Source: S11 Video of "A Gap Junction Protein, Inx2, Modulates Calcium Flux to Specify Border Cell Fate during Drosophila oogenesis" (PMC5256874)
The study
The authors work on the Drosophila egg chamber, in which a single layer of somatic follicle cells surrounds the germ line cells. They study how the gap junction protein Inx2, calcium and endocytosis relate to the specification of border cells, a migratory group that arises from the anterior follicle cells.

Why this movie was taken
It records calcium and membrane uptake together in one live, dissected egg chamber with no Inx2 knockdown (c306-Gal4; UAS-GCaMP6; this driver is strong in anterior follicle cells). Magenta is the calcium sensor GCaMP6, brighter when free calcium rises. Cyan is FM4-64, a dye that labels cell membranes and is used to follow endocytosis. The three panels appear to be GCaMP6 (left), FM4-64 (middle) and the merge (right). White arrows, added by the authors, point to the same places in each panel. Confocal imaging, channels taken in sequence; the printed clock runs from 0.0 to 18.5 min over 84 frames. Scale bar 10 µm.

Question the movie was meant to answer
How do the calcium signal and the membrane dye each behave over time in the same follicle cells, and is there any relation between them?

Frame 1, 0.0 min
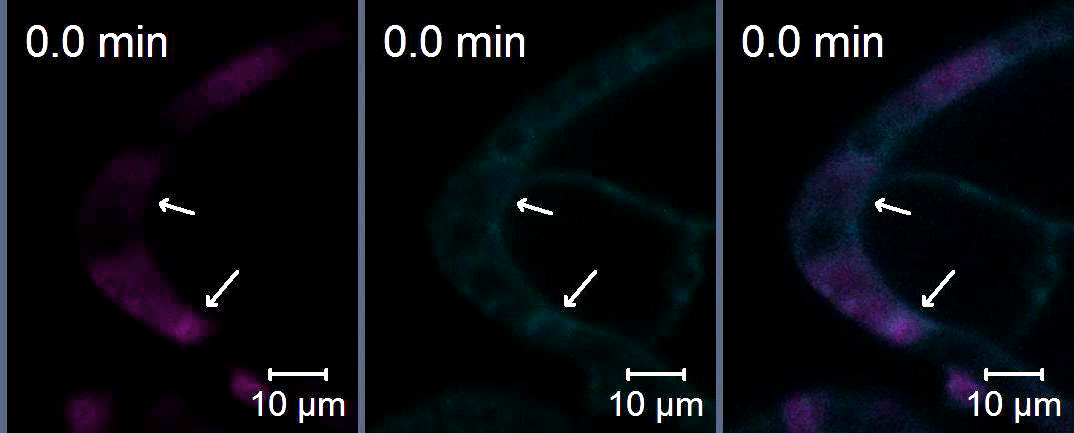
The follicle cells here form a one-cell-thick epithelium curving around the end of an egg chamber, presumably the anterior end given the driver, with their apical faces against the large germ line cells. In this epithelium, gap junctions built from innexins such as Inx2 are known to link neighbouring cytoplasms, so calcium, or a messenger that releases it such as IP3, could pass from cell to cell. Calcium can also influence membrane trafficking, and endocytosis shapes how cells receive signals, including the JAK-STAT signal that specifies border cells. With Inx2 intact, the movie asks whether calcium rises and dye uptake go together in the same cells.

At the start, the epithelium looks quiet but uneven. GCaMP6 is moderate in several follicle cells, brightest in a small area near the lower arrow, and weak in the cells between the patches. One frame cannot tell higher calcium from stronger sensor expression; only change over time can. FM4-64 faintly outlines the follicle cells and the germ line membranes, leaving dark rounded areas that are probably nuclei. Dye in the follicle cells is dim and diffuse, with no clear bright puncta, so little uptake is evident yet. The sensor-positive cells outside this epithelium may be stalk cells or part of a neighbouring chamber.

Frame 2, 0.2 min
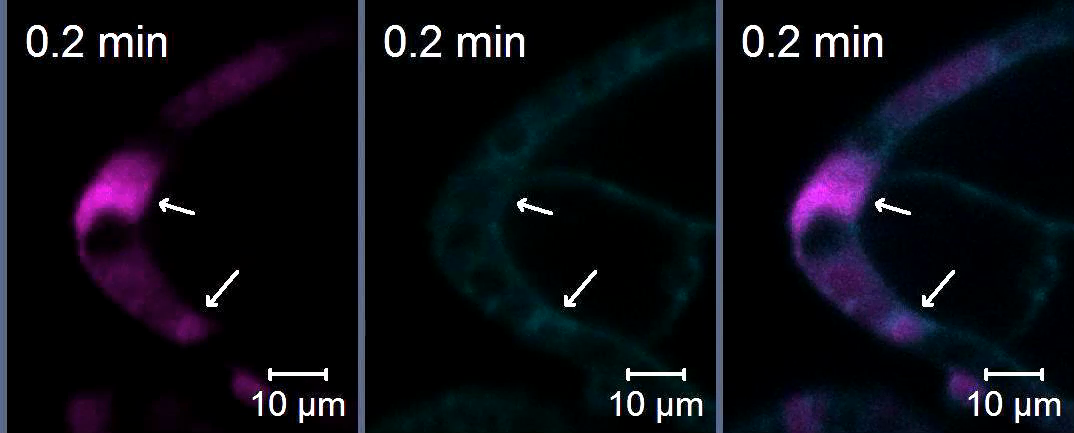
A group of one or two follicle cells beside the upper arrow has fired a calcium transient, with GCaMP6 going from among the dimmest in the epithelium to the brightest within one frame interval, about 13 seconds. Sensor expression cannot change this quickly, so free calcium rose, and this patch's earlier dimness largely reflected low calcium. A rise this fast would fit release from the endoplasmic reticulum through IP3 receptors, or entry through the plasma membrane; the frames cannot distinguish them.

The large rise stays local, but it is not quite alone. A weakly labelled cell farther along the epithelium, between this group and a brighter distant pair, roughly doubles in the same interval, and the cell across the dark rounded area brightens slightly; the lower-arrow cell does not. With no delay resolved, weak coupling, a shared trigger or coincidence would all fit. A rounded area at the transient's edge stays dark with a thin sensor-positive rim, probably a nucleus excluding the sensor, or a neighbour with little sensor or low calcium. FM4-64 shows no new accumulation in the active cells, so any link to uptake would have to appear later.

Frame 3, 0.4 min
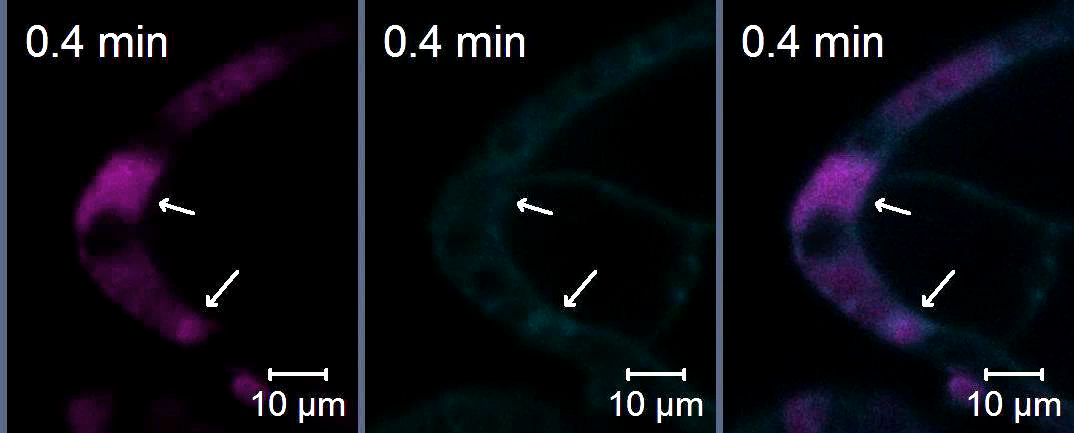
The calcium transient beside the upper arrow is already subsiding where it was strongest, so the part next to the dark rounded area is clearing calcium within about 13 seconds of the brightest frame. GCaMP6 there falls to about half, while the part farther from the dark area holds its level, leaving calcium more even through the patch. That would fit a local release that mixes by diffusion while pumps return calcium to the endoplasmic reticulum (SERCA) or out across the plasma membrane, or two cells with different time courses. GCaMP6 itself releases calcium slowly, so free calcium may have fallen faster than the signal shows.

The weakly labelled cell farther along the epithelium still brightens a little as the main transient falls, whereas the cells toward the lower arrow do not. Passage of calcium or IP3 through gap junctions is therefore possible on one side, but the rise is small and gives no clear wavefront. FM4-64 shows no new puncta in the active cells, and its faint enrichment near the lower arrow has not grown, so no uptake is evident yet.

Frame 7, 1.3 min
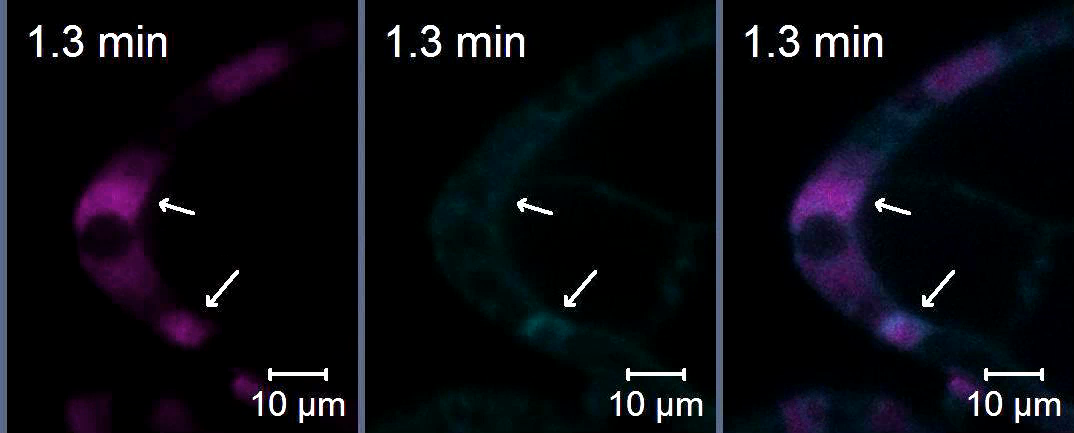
The calcium signal beside the upper arrow is now breaking up along what is probably a cell boundary. GCaMP6 more than halves in the part farther from the dark rounded area, whereas next to it the signal dips until about 0.7 min and then climbs again by about half. One cell losing calcium while its neighbour gains it makes two adjacent cells with separate dynamics likelier, and weakens my earlier idea of one release mixing through a shared cytoplasm.

Farther along the epithelium, the near cell of the distant pair brightens modestly, peaking at 0.7–0.9 min, after the weakly labelled cell between it and the arrow had risen; both then fade. The order would suit a weak spread away from the first firing, but this is one small sequence and each cell could be acting alone.

At the lower arrow, FM4-64 builds by about half into a partial ring around a sensor-positive centre. This fits dye collecting in membranes around a nucleus, perhaps by endocytosis, in a cell whose GCaMP6 was already relatively bright. The upper active cells gain no comparable dye, so a transient alone has not led to visible uptake within a minute. Germ line membranes fade by about a third meanwhile, so a focus shift may contribute.

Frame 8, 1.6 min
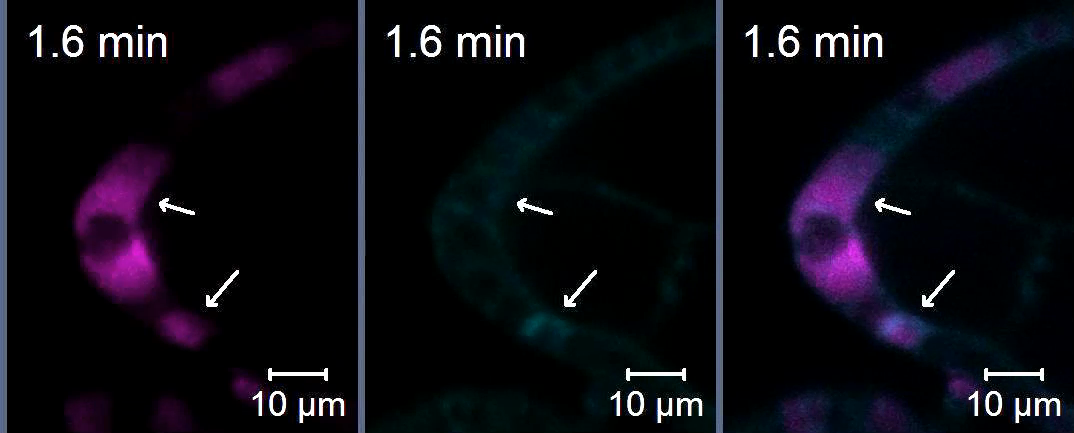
The neighbouring follicle cell, across the dark rounded area from the upper arrow, has now fired its own calcium transient. GCaMP6 there goes from dim to the brightest in the epithelium within about 13 seconds. The rise is strongest at the cell's germ line-facing side, beside the dark area and toward the previously active cells, and weaker toward the lower arrow. Neighbours have now fired in succession, about 80 seconds apart. It would fit calcium or IP3 crossing gap junctions and triggering release from the new cell's own stores, but independent firing or a shared external signal could give the same order.

Beside the upper arrow, the far part brightens by about a third in the same interval, while the part next to the dark area, which lies between it and the firing cell, barely changes. Two separated cells rising together would suit a common trigger, or a messenger that passes through the middle cell without a further rise there. The lower-arrow cell does not join in: its GCaMP6 is essentially level, while its FM4-64 continues to rise slightly. The newly firing cell gains no visible dye.

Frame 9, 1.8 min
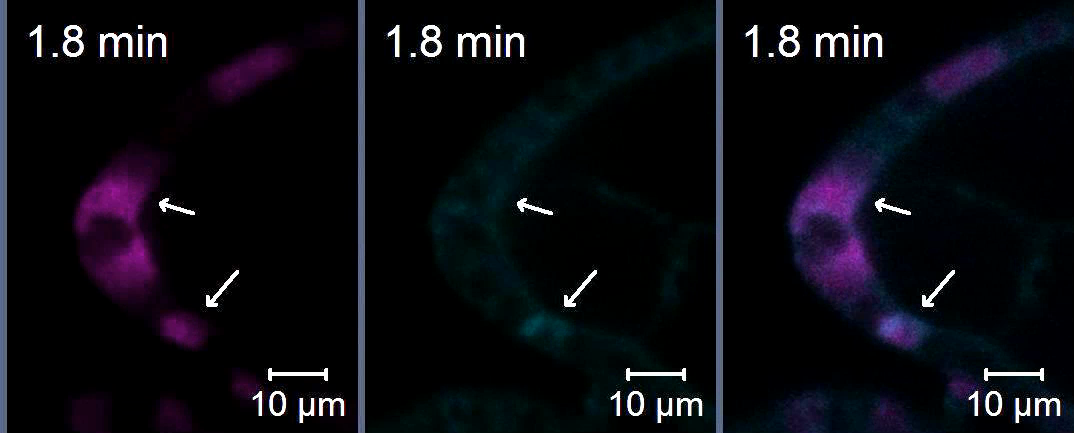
The second follicle cell is already clearing calcium, about 13 seconds after its GCaMP6 peak. Its signal falls across the cytoplasm, most toward the lower arrow, and stays highest at the germ line-facing side beside the dark rounded area, where the rise was strongest. Both sharp peaks therefore begin to subside within one frame of their brightest point, as expected if pumps such as SERCA quickly outpace a brief release, although neither cell has returned to its starting level.

Beside the upper arrow, the far part loses the calcium it had just gained, while the part next to the dark area falls only slightly. The far part thus rose and fell in step with the second cell although the middle part did not, which makes separate cells responding to a common event likelier than simple exchange across one boundary; limited gap junction coupling is not excluded.

The lower-arrow cell dims slightly overall, so it is not the next cell to fire. Its FM4-64 remains concentrated, while the recently active cells still gain no clear puncta, so dye accumulation and recent calcium activity remain in different cells.

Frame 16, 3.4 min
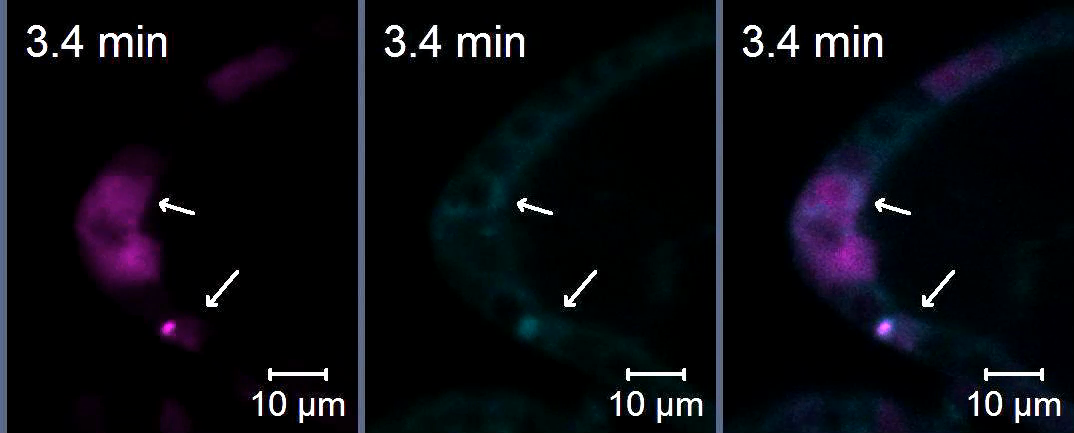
The cell at the lower arrow now holds a sustained bright GCaMP6 focus beside its dye-rich membranes. The sensor signal begins to concentrate on the side toward the recently active cells by about 2.0 min, is strongest near 3.0 min in a spot about 2 µm across, and persists while the rest of that cell dims. FM4-64 was already rising here and now gathers into a compact mass overlapping the focus, so dye accumulation came first. Calcium lingering beside endocytic membranes, or trapped or aggregated sensor in a stressed, condensing cell, could explain it. Germ line membranes and outlying sensor-positive cells almost disappear over the same minutes, so the focal plane is leaving them and may be bringing this compartment into view.

The upper cells do not fire again, but neither do they recover: the cell next to the dark rounded area and the germ line-facing part of the second cell hold a plateau at over half their peaks, several times their starting levels. Continued release or entry, balanced by pumping, would fit better than a single brief release. Near the upper arrow, FM4-64 sharpens around a rounded, dye-poor area filled with GCaMP6, probably a nucleus, so sensor seems able to enter some nuclei. The dark area gains signal in both markers, which fits the plane moving off it, and the sharper dye nearby need not mean new uptake.

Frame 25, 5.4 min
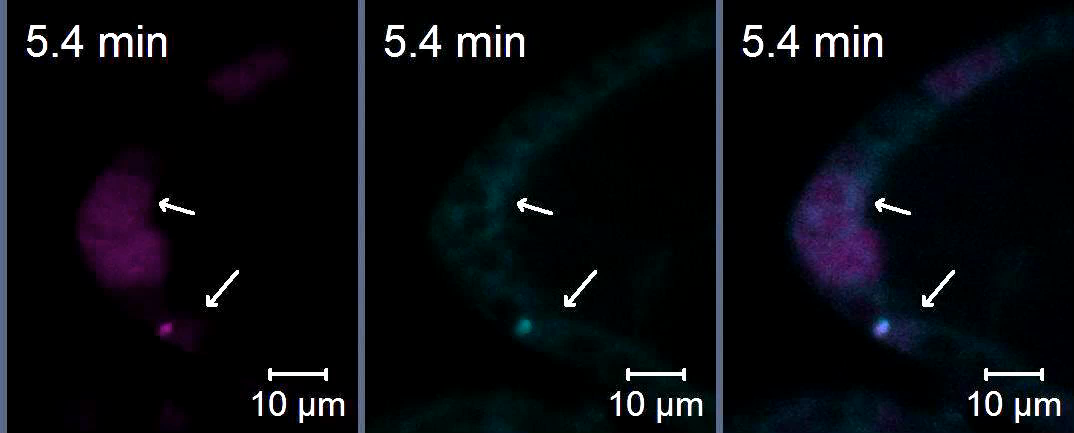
The anterior follicle cells are losing their calcium plateau, while one cell farther along the epithelium fires briefly on its own. GCaMP6 falls by about a third to almost a half in the upper-arrow and second-firing cells, over minutes rather than the seconds of the first fall. The cell next to the dark rounded area is still about four times its starting level, so its calcium probably remains raised; bleaching and focus drift contribute to the slope. The dark rounded area now nearly matches its surroundings. It is filled in for both markers while germ line membranes are almost invisible, so the focal plane has probably moved off it; its earlier darkness need not mean low calcium.

At 4.7 min, the near part of the distant cell pair doubles within about 13 seconds, then fades by 5.4 min; its partner and the cells between do not follow, so no wave links it to the arrowed cells.

At the lower arrow, FM4-64 condenses into a sharper, brighter punctum as GCaMP6 in the same focus falls by about half. Because the two markers change in opposite directions there, neither dye bleed-through nor focus alone explains both; endocytic membranes may be compacting as local calcium falls, but a shrinking, dying cell remains possible. Near the upper arrow, dye stays about level, so no delayed uptake is evident after the transients.

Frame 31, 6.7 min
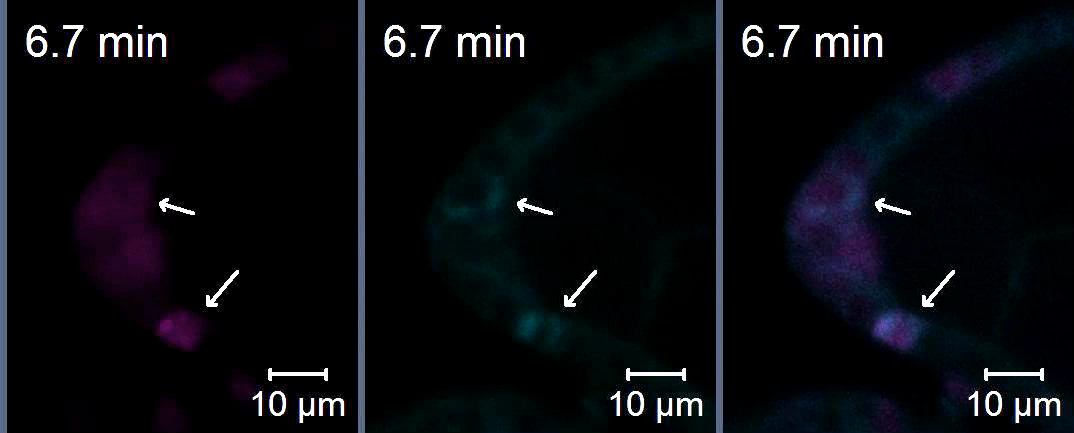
The lower-arrow cell regains GCaMP6 signal across its whole body, beside the focus it already held. The signal spreads from about 5.8 min and reaches about its starting brightness by 6.7 min, making this the brightest cell in the epithelium while the upper cells keep dimming. A slow calcium rise by entry or release is possible, but the simpler reading is a returning view of the cell body: germ line membranes and outlying sensor-positive cells, which had faded with it, begin to reappear over the same minute. The cell does not exceed its earlier level, so raised calcium is not established.

In the same cell, the compact FM4-64 punctum loosens into dimmer patches on either side of a sensor-filled, dye-poor centre, probably the nucleus. This resembles its partial ring at 1.3 min, which weakens my suggestion of a shrinking, dying cell, and it is what a different slice through an unchanged cell would show.

The dark rounded area also begins to darken again in both markers, as expected if the plane is moving back. Near the upper arrow, FM4-64 still borders a nucleus, slightly dimmer on the germ line-facing side, while calcium in these cells continues down; there is no sign of a dye response of their own.

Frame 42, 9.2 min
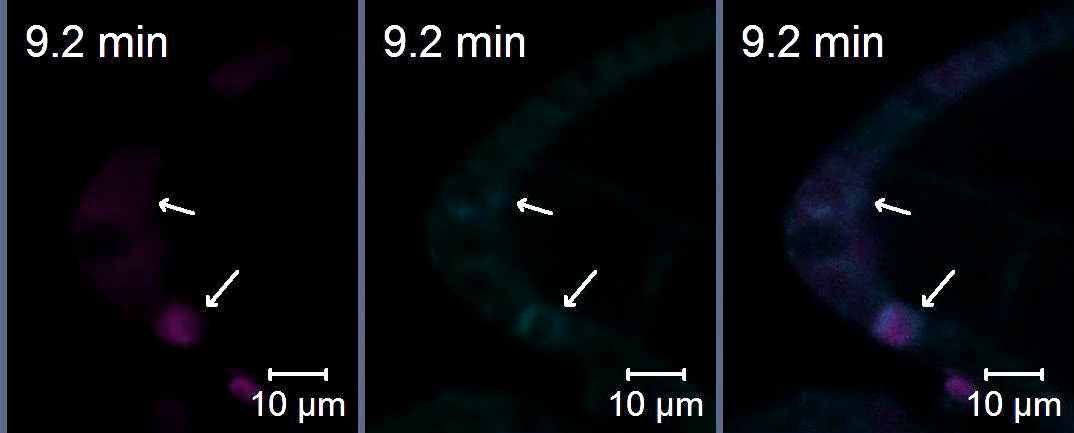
The lower-arrow cell keeps roughly its starting GCaMP6 brightness for more than two minutes, while the other follicle cells keep dimming. Its signal fills a compact, nearly even body and does not exceed what it showed in the first minutes, so a steady resting level at this plane explains it as well as continued calcium entry. Bleaching alone should not spare one cell, but a focal plane moving toward its middle could offset bleaching. FM4-64 there changes from two patches into a thinner partial ring around the sensor-filled centre and dims by about 40 percent, so the steady sensor signal is not matched by growing dye accumulation.

Near the upper arrow, GCaMP6 declines gradually without new firing, approaching its level before the first transient, and FM4-64 shrinks from an outline around the nucleus to a patch bordering the dark rounded area. That area darkens again from about 7.2 min in both markers, just as germ line membranes and one outlying sensor-positive cell become clearer. It therefore behaves as a structure within one focal plane, probably a sensor-excluding nucleus or a sensor-poor cell, and the dye changes around it probably owe much to the same drift.

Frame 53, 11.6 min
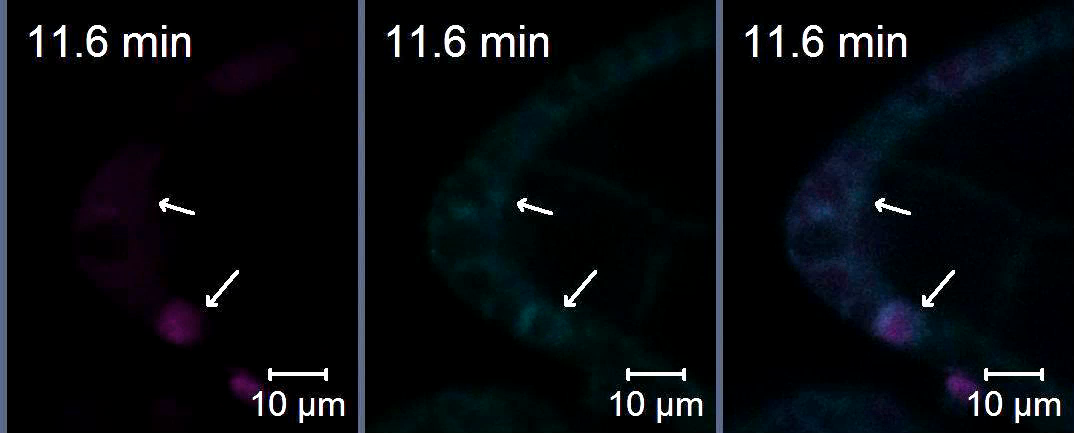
The anterior follicle cells remain quiet, with no new calcium transient for more than two minutes. GCaMP6 keeps fading in the upper-arrow cells and the second-firing cell, while the distant pair stays dim. The upper-arrow cells are now close to or below where they stood before firing, so the fade fits calcium settled at rest plus bleaching. The lower-arrow cell dims only slightly and stays far brighter, but still below its starting level, which suits a steady, well-labelled cell as well as one with raised calcium.

FM4-64 does not build up gradually. It is flat until about 11 min and then steps up by about a fifth in a single frame, in follicle cells, germ line membranes and the neighbouring chamber alike, and stays there. A change this sudden and general cannot be uptake, since endocytosis would proceed cell by cell over minutes; it is more likely a change in detection or display, as GCaMP6 shows no such step. Apart from it, the dye near the upper arrow and along the germ line-facing side shows no growth, and in the lower-arrow cell it remains a broken partial ring. Neither the recently active cells nor the bright lower-arrow cell is visibly accumulating dye in this interval.

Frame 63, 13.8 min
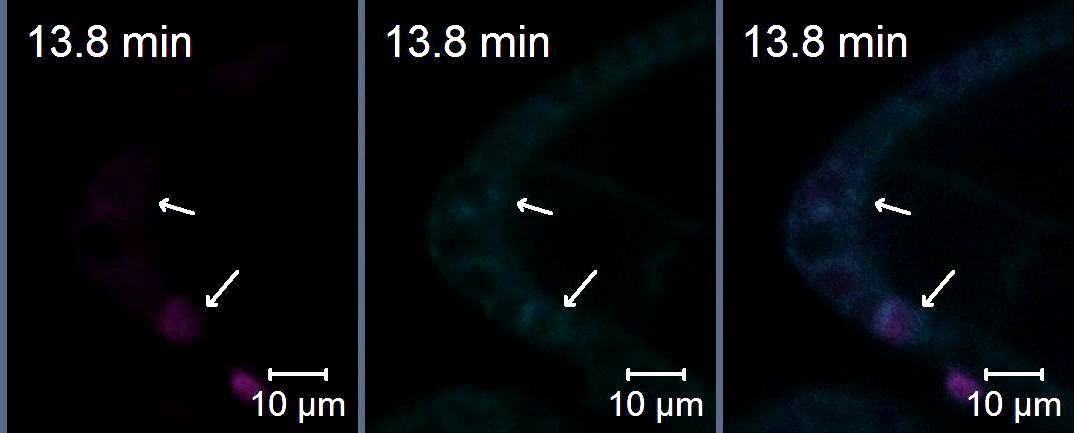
The lower-arrow cell is now losing the GCaMP6 brightness it had kept for minutes, although it remains the brightest cell in the epithelium. The signal falls by about a third over two minutes, with no step or new peak, to less than half its level at the start of the movie. Falling calcium would fit, with slower entry or clearance catching up, but bleaching probably contributes, because the upper-arrow cells, the second-firing cell and the distant pair fade as well. One outlying sensor-positive cell instead brightens modestly, so its calcium may be creeping up, unless focus favours it.

No follicle cell fires again, yet FM4-64 persists near the upper arrow. The patch bordering the dark rounded area stays, and a smaller spot on the germ line-facing side remains, varying in sharpness along the way. These may be endocytic compartments, but neither grows. In the lower-arrow cell the dye also dims by about a third, alongside the sensor. Dye retention near the upper arrow therefore does not require ongoing transients, which fits constitutive membrane traffic but does not exclude a role for the earlier calcium.

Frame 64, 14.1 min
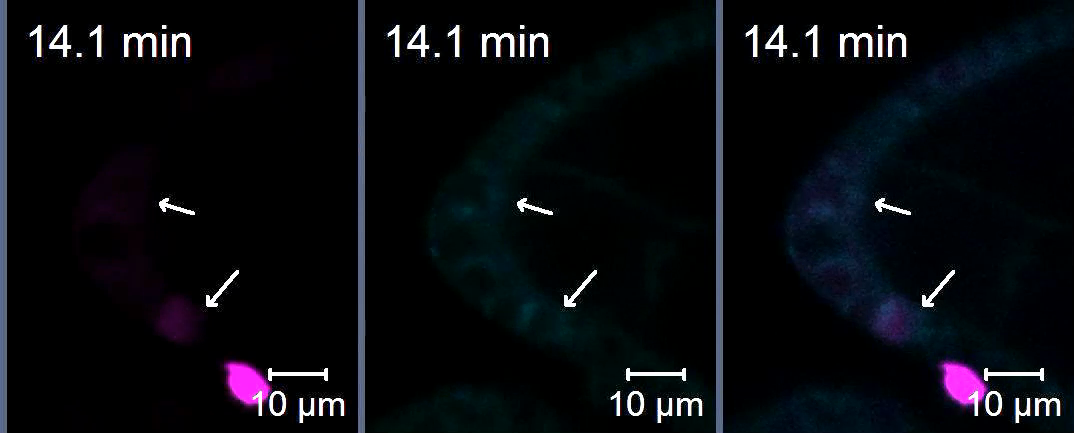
The outlying sensor-positive cell, outside the epithelium beyond the lower arrow, has fired the strongest calcium rise so far. Its GCaMP6 jumps from moderate to saturated within one frame interval, about 13 seconds, far too fast for sensor expression and too large and local for focus drift. Release from the endoplasmic reticulum or a burst of entry would fit; a membrane failing in a damaged cell is also possible. The cell looks larger, but saturation may account for this.

The rise does not reach the follicle cells. The lower-arrow cell, the nearest, keeps dimming slightly, and the upper cells stay low. That would be expected if this is a stalk or other cell not strongly coupled to the epithelium; the c306 driver is reported in stalk as well as polar cells (PMC11589785). It shows no distinct FM4-64 accumulation, and the germ line-facing dye spot near the upper arrow becomes less distinct, so no uptake accompanies the rise.

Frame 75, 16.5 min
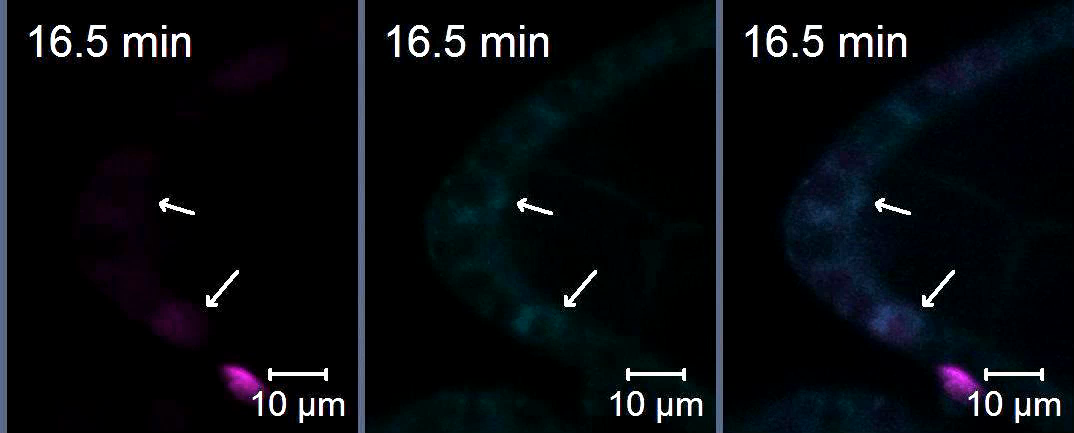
The outlying cell is losing its large GCaMP6 signal, far more slowly than the follicle cells lost their first sharp peaks. It stays saturated until about 15.0 min, then falls over the next minute and becomes uneven, while remaining the brightest in view. This would fit pumps working against a large or prolonged release, and make a failed membrane less likely, though sensor leakage or focus drift could also dim it.

The second-firing follicle cell meanwhile has a weak, slower calcium rise, mainly at its outer side, from about 14.5 min to a plateau near 15.0–15.6 min, gone by 16.5 min. It starts within half a minute of the outlying cell's surge, but the lower-arrow cell, lying between them, keeps dimming until about 15 min, so no visible relay connects them. The distant pair also brightens modestly toward the end.

In the lower-arrow cell, FM4-64 nearly doubles in a patch beside the sensor-filled centre, almost all of it after 15.2 min, when GCaMP6 has stopped falling and stays low and level. Dye accumulation is therefore not tracking calcium moment by moment; delayed uptake is possible, but the dark rounded area is filling in again, so focus probably contributes.

